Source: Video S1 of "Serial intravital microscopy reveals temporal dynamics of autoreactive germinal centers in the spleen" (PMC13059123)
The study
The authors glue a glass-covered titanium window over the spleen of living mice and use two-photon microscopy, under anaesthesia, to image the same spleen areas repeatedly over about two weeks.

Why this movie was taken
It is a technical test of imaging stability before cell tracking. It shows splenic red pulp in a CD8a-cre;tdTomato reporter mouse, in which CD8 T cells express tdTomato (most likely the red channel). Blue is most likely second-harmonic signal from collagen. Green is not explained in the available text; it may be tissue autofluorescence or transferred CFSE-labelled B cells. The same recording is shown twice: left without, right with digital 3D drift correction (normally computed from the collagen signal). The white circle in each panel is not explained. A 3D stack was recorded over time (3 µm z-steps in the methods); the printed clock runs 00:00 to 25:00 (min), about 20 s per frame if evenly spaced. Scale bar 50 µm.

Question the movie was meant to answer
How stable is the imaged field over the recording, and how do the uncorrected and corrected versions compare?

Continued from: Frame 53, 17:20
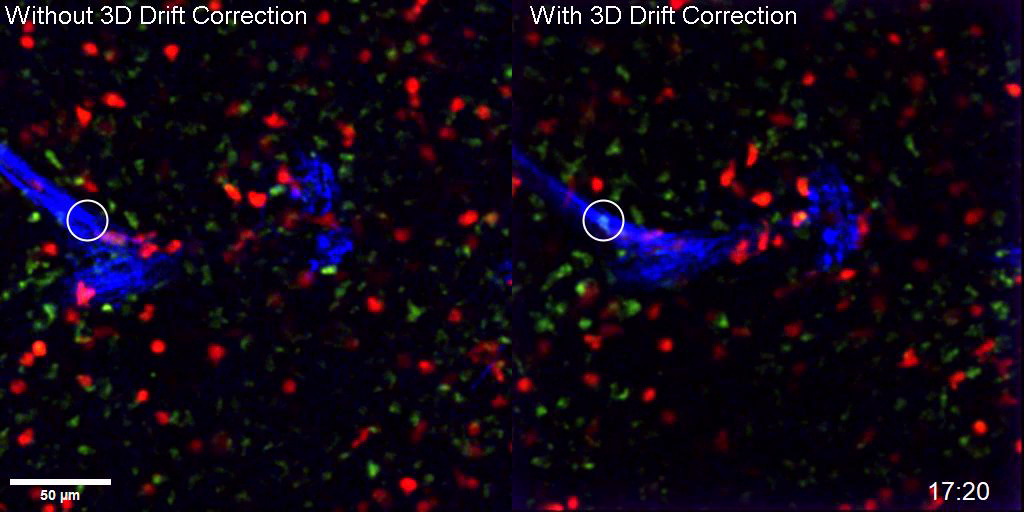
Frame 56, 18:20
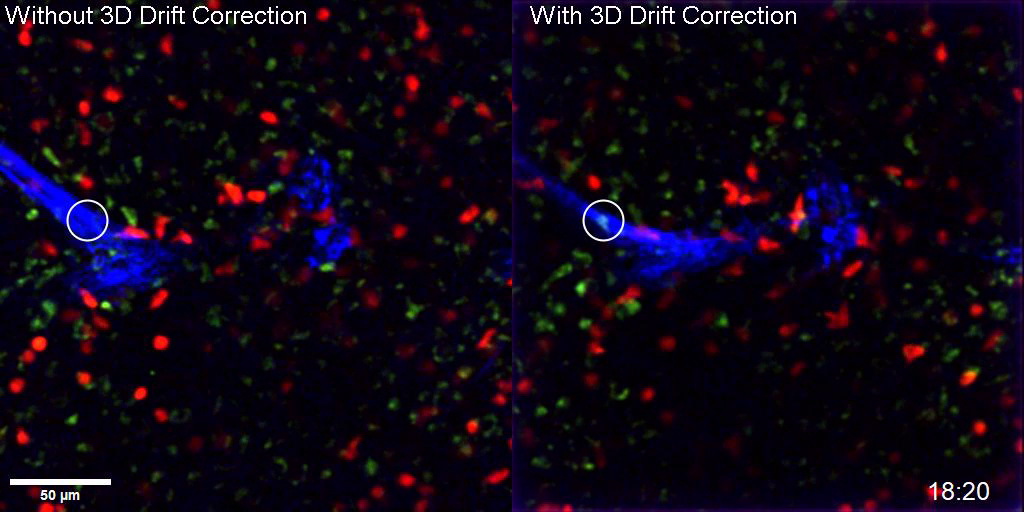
CD8 T cells are queuing and regrouping around the collagen framework. On the sheet's upper margin, one T cell stretches along the fibres and shifts roughly 10 µm toward the tip, mostly in the first 20 s. Those ahead briefly join into a chain, then part as one swings upright off the margin, so a T cell can follow this edge and soon turn away from it.

In the gap, T cells draw together into a branched clump in the corrected view, reversing the spread at 17:20. Beside it, another apparently slides about 13 µm down the patch's inner border, possibly merging with a neighbour.

Below the sheet, T-cell signal stretches out of the collagen and separates into two bodies, while another T cell elongates and crawls about 9 µm toward the sheet, past an autofluorescent body that stays put. One T cell farther below fades beside a parked neighbour that stays bright, so it probably left this depth itself.

Parked T cells shift 1–3 µm; the landmark still shows only with correction.

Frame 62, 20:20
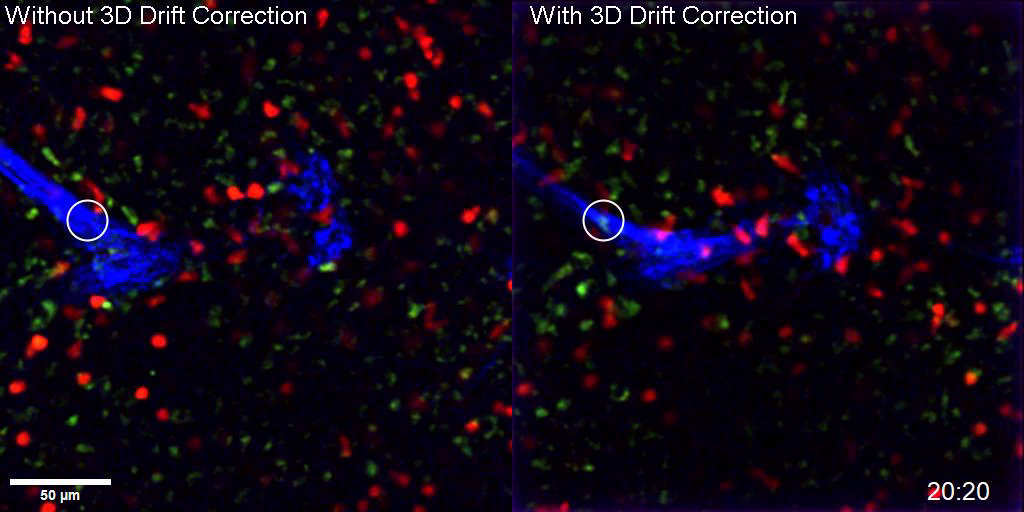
CD8 T cells leave the clump in the gap and converge on the thin collagen joining sheet and patch. With correction, the clump stays tight until about 19:00, then opens: one T cell stays, one works about 12 µm down to the sheet's tip, and a nearby rod-shaped one covers about 18 µm in 80 s (roughly 13 µm/min) to settle beside it. Release followed by regrouping fits a crossroads in the reticular mesh better than a lasting cluster.

The patch's borders remain in use. One T cell creeps about 15 µm down the inner border past an autofluorescent body, rather than merging as I suggested at 18:20; another apparently rounds the outer border to its lower edge. Against this inflow, a T cell backs from the sheet's tip along its lower margin, while its neighbour crawls about 12 µm away from the collagen, so nothing imposes one direction.

Most parked T cells shift by no more than about 1 µm. The landmark shows clearly only with correction: the uncorrected field hardly shifts sideways in this interval, about 3–4 µm in all since the start, and the depth offset persists.

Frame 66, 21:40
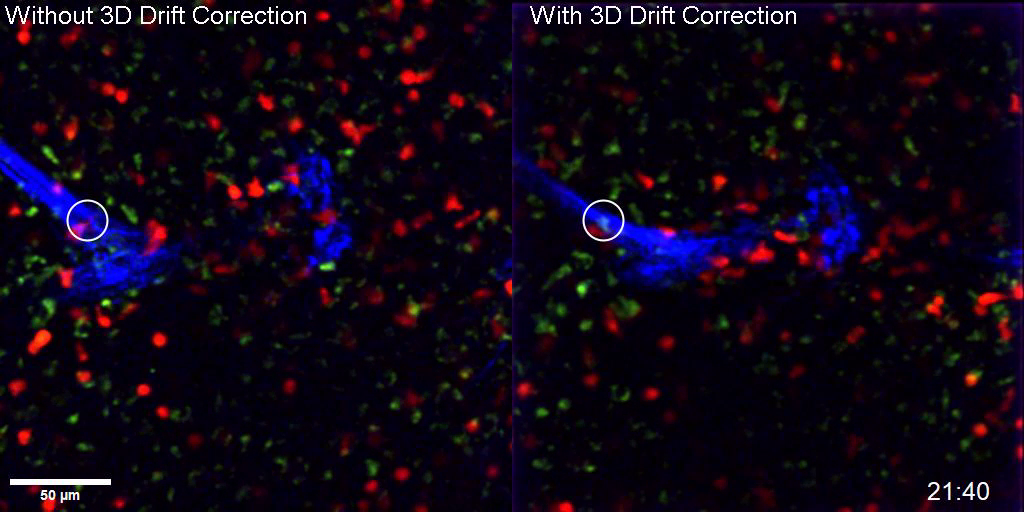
CD8 T cells leave the thin collagen joining sheet and patch almost as soon as they gather there. The pair I described at 20:20 as settling had only paused: with correction, both stretch into a branched outline, then slip below the sheet's tip and separate, travelling roughly 15–20 µm in 80 s. The neighbouring signal beside the patch resolves into two T cells, one curving toward the bridge while the other lags. Such brief contacts fit a shared junction in the reticular mesh better than stable adhesion.

Supply to this junction continues. Above it, another T-cell signal divides into one cell that stays and one that crawls about 13 µm toward the collagen; another approaches the sheet at a steady 13 µm/min. On the sheet's upper margin, a looped T cell flattens along the fibres. At the landmark's site, a T cell apparently crosses the strand instead, so fibres guide without confining.

Parked T cells shift only 1–2 µm, and the landmark remains visible only with correction.

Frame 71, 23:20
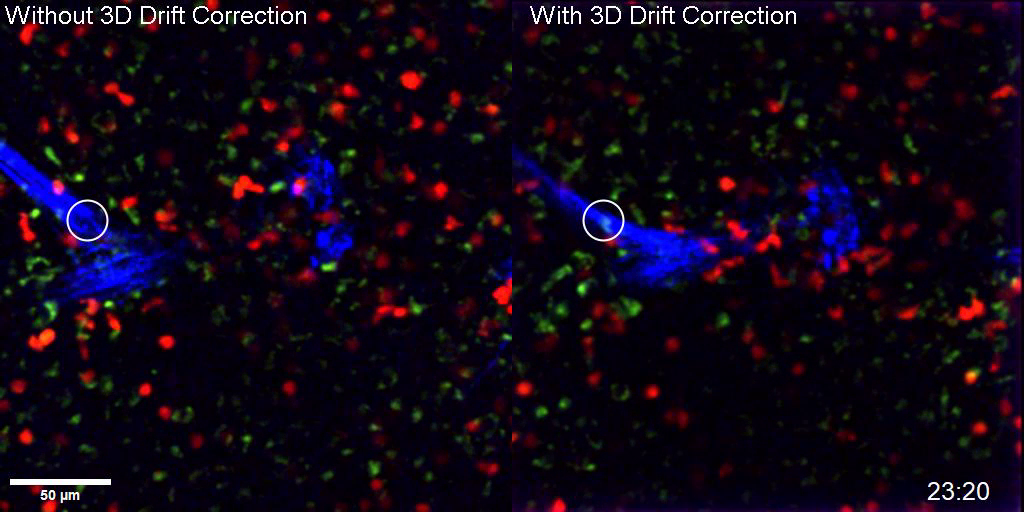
CD8 T cells resume crawling from the collagen margins and regroup in the gap. Without correction, the looped signal on the sheet's upper margin flattens, then separates by 22:40: one body stays almost in place while the other crawls about 13 µm past the sheet's tip before dimming, so the single looped T cell I described at 21:40 was probably two. Below the sheet, another T cell leaves the collagen and covers about 18 µm in 100 s (roughly 11 µm/min).

Nearby, a T cell heads back toward the strand, about 12 µm in a minute, so traffic still runs both ways. A pair in the gap stays parked for about 80 s, then joins into a branched outline. At the patch's inner border, a T cell arches along the fibres and rounds up over them, perhaps squeezing into the mesh.

With correction, T cells gather again at the bridge and the patch's lower edge. Most parked cells shift 1–3 µm; the landmark remains visible only with correction, so the depth offset persists.

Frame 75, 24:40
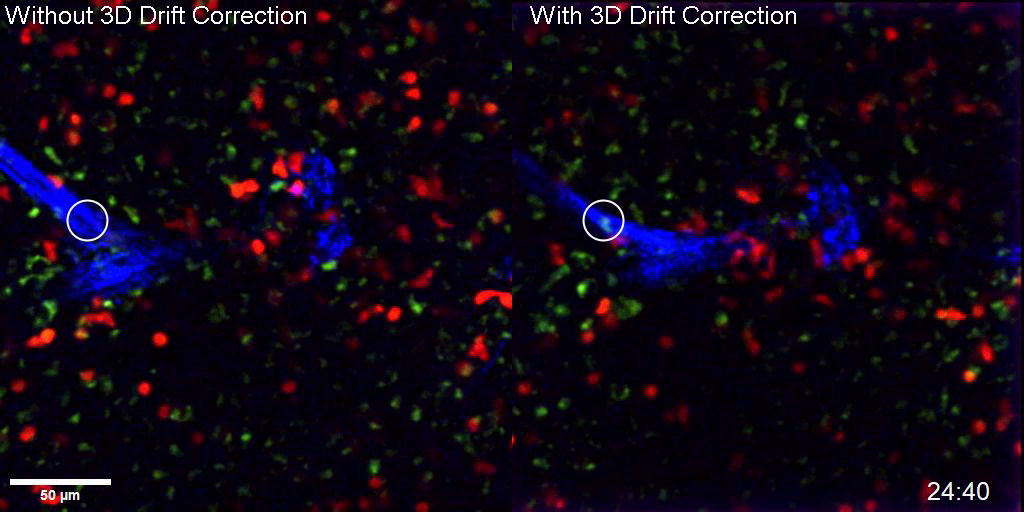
CD8 T cells repeat the gather-and-release cycle at the collagen bridge. With correction, neighbours at the sheet's tip converge into a dense branched clump by 24:00, hold about 20 s, then open into a loose ring by 24:40, again suggesting a crossroads more than lasting adhesion. A rod-shaped T cell above keeps crawling toward the patch, about 13 µm in 80 s (roughly 10 µm/min).

At the patch, T cells stretched along the lower edge shorten and round up against it. Another climbs about 15 µm up the inner border, lengthening parallel to the fibres; earlier T cells descended here, so collagen guides without setting a direction. Without correction, T-cell signals also accumulate at the patch's upper inner edge, by arrival or change of depth.

Most parked T cells shift 1–2 µm, one about 4 µm. The landmark remains bright only with correction. Near the recording's end, the autofluorescent bodies have drifted sideways by about 4–5 µm without correction but only about 1 µm with it; the depth offset, which replaces the cells in view, is the larger loss.

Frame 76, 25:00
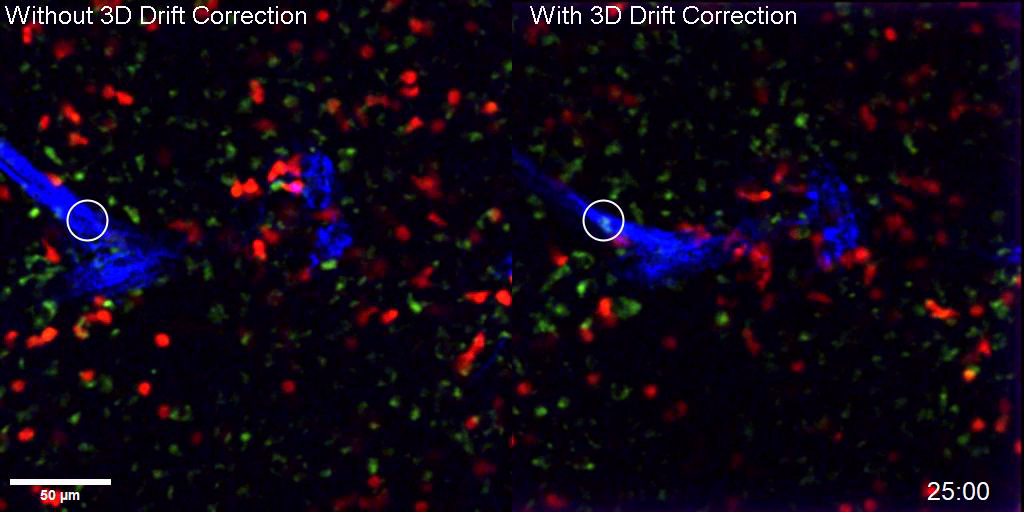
CD8 T cells are still crawling as the recording ends, so 25 minutes of imaging has not visibly stopped their migration. With correction, the rod-shaped T cell in the gap extends its front about 5 µm toward the patch in 20 s while its rear hardly moves. Beyond the patch's outer border, a rounded T cell stretches to about 20 µm, and a rod farther below bends as one end reaches toward the collagen. These changes fit actin-driven protrusion before the cell body follows.

At the sheet's tip, the loose ring gathers into a band hanging below the collagen, another turn of the junction's cycle. At the patch's lower inner border, T-cell signal now overlaps the fibres, by squeezing among them or lying at another depth.

Parked T cells shift about 1 µm or less over this interval. The landmark remains bright only with correction: the spleen slid sideways by only about 4–5 µm in 25 minutes, while its depth offset, building from about 02:40, needed correcting to follow the same cells.

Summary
Splenic red pulp combines a nearly fixed scaffold with mobile lymphocytes. Collagen, probably trabecular or perivascular, and mostly stationary autofluorescent bodies, possibly macrophages, form the reference. Against it, cells that are most likely tdTomato CD8 T cells stretch, pause, turn and resume. The crawlers described here move at roughly 6–20 µm/min, but they are the fast minority: with correction, typical net speed over 80 s is about 2–3 µm/min, and some 40% of followed cells stay below 2 µm/min. Gradual, stop-and-go reshaping suggests amoeboid crawling rather than free blood flow.

T cells crawl from the start, climb the strand by 04:20, build a clump between sheet and patch at 06:40 and disperse by 09:00. At 12:20 they stream toward the collagen and line the patch's border. From 17:20 to 25:00 they move both ways along the fibres and repeatedly gather and separate near the thin collagen bridge. Meanwhile rounder T cells below the sheet stay parked or creep slowly. Migration continues at 25:00. Cells were followed in single planes, so some apparent contacts, mergers and exits may reflect overlapping depths or mistaken identity.

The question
The movie answers it well for lateral drift and less completely for depth. Without correction, the autofluorescent bodies slide about 4–5 µm in 25 minutes, mostly gradually, with steps between frames of about 0.3 µm and rarely 1 µm. Correction leaves about 1 µm overall, up to 2–3 µm in parts of the field.

Depth drift matters more. The landmark, a spot bright in the unexplained channel on the strand, drops to about 60% of its starting brightness by 02:40 without correction and reaches background by 07:40; the sheet's tip and bridge also fade. With correction it remains visible, though at roughly half its starting brightness, so recovery is incomplete or the spot itself changes. At 25:00 the collagen image still matches 00:00 closely with correction (correlation 0.93) but not without (0.57). Thus T cells seen without correction increasingly belong to another depth. The depth change itself cannot be read in micrometres from single planes, and frames every 20 s cannot show breathing jitter or two-week stability.

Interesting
1. *Parked and crawling cells coexist.* With correction, four round cells below the sheet end only about 2–8 µm from where they began, while others cross 20 µm in 80 s. Earlier intravital work also found red-pulp T cells mostly rounded and immotile, with a smaller moving fraction (PMC7237890). The parked cells could be adherent or resident T cells, or another CD8a-lineage cell type. Behaviour: fairly sure; identity: unknown. Test with CD44, CD69 and CD11c staining, vessel labelling and integrin blockade.

2. *Collagen borders seem to guide crawling.* T cells align with strand, sheet and patch, but travel both ways and sometimes cross or leave. T cells entering the white pulp follow perivascular tracks associated with large collagen bundles, but in one direction (PMC7237890), and cells in white-pulp regions with aligned collagen move more directly (PMC13721799). Whether this strand holds a vessel is not shown. Fibres or ensheathing stromal cells may provide tracks without direction. Moderately sure. Test by comparing 3D track angles near and far from collagen with randomised tracks, with stroma and vessels labelled.

3. *The gap beside the bridge acts like a crossroads.* Clumps form and open repeatedly (06:40–09:00, 18:20–20:20, 24:00–24:40), suggesting a junction, a sinus opening or local chemokine. Low to moderate confidence, since depth overlap can mimic contact. Test with faster, finer 3D tracking, sinus labelling and chemokine-receptor blockade.

